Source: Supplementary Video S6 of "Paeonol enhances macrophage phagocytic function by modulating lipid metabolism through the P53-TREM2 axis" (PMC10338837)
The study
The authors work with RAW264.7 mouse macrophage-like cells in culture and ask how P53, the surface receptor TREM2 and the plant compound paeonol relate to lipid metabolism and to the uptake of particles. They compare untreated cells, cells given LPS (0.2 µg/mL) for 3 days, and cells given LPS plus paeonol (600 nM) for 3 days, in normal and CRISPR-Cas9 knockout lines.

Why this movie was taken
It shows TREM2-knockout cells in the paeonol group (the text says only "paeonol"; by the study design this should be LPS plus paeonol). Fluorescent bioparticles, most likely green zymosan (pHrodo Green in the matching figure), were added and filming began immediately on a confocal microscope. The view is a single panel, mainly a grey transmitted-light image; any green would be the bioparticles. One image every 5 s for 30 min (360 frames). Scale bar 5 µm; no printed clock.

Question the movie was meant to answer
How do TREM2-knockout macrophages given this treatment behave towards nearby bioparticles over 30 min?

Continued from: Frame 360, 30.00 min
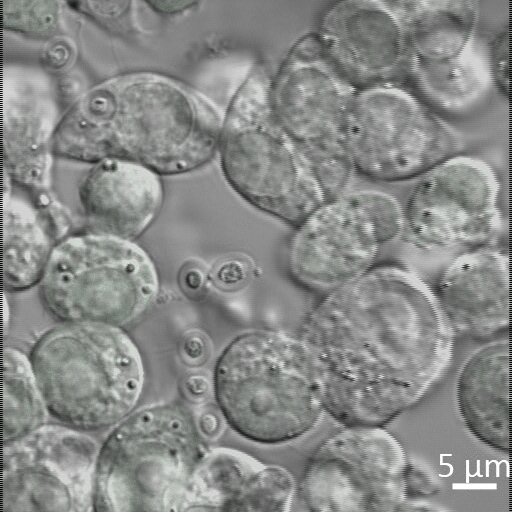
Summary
RAW264.7 macrophages take up particles only after contact, receptor binding and actin-driven membrane closure. Here, contact depended largely on chance. Probable zymosan bodies, some with a faint fluorescence of their own even outside cells, settled into focus and were carried by thermal motion or flow. A linked pair swung close to rounded macrophages at about 3.6, 14 and 24–25 min but was never captured.

The cells were motile. The large rounded macrophage extended and withdrew its edge beside a trio of particles at about 6, 10, 14 and 17 min, drew back a broad wedge at 21–22 min, then extended a probable filopodium at 24 min.

At 25.2–25.5 min the trio's lowest body met its advancing lobe. Membrane appeared to rise around the body, and by 25.9 min a ring lay inside the cell outline, where it stayed beside the nucleus until 30 min while the cell reshaped. This is probable uptake, although closure was not resolved. The ring never fluoresced above the surrounding cytoplasm, so nothing showed acidification. Several other bodies remained outside, including one that rested beside the pointed macrophage from about 21 min without a cup.

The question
The movie answers the question partly. The treated TREM2-knockout macrophages stayed motile but left most nearby bioparticles uncaptured. The frames from 3.59, 14.37 and 24.23 min show near-contacts without cups. One cell probably engulfed one particle: contact at 25.24–25.49 min, enclosure by about 25.9 min, and a ring with a bright core retained to 30.00 min. If so, TREM2 is not strictly required for uptake here. At 30 min two bodies remain near that cell, which fits one trio member having entered. A body at the edge of the lower-margin macrophage, covered by a smooth margin by 25.9 min, is a weaker second candidate. In companion movies of the study (their treatment groups were not confirmed), bodies inside cells can show a distinct fluorescent spot, at least twice the contrast of anything inside these cells, so strongly acidified cargo should have been visible. Without confirmed, matched wild-type and untreated cells, neither poor nor surviving uptake can be assigned to TREM2 or paeonol.

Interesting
First, neighbouring macrophages responded differently: one repeatedly protruded beside particles before probable uptake, while the granular rounded cell stayed smooth despite close approaches. This could reflect differing adhesion or receptor levels, or simply chance. The difference is clear, its cause is not. Tracking many cells with an actin reporter and Dectin-1 staining, with and without particles, would test it.

Second, a macrophage at the lower margin changes from showing a smooth, round compartment of about 2.5 µm in the first minutes to showing a folded body nearly 6 µm across by 6.6 min, which persists and later lies in a clear space. It could be an engulfed dying cell coming into focus, a remodelling vacuole or an irregular nucleus. My confidence is low. DNA and membrane dyes with z-stacks would separate these.

Third, faint diffuse fluorescence differs between cells from the first frame, before visible uptake, and changes little over 30 min. Autofluorescence is likely; residual reporter from the knockout construct is a guess, if one was used. Imaging without particles, spectral scans and parental cells would tell.

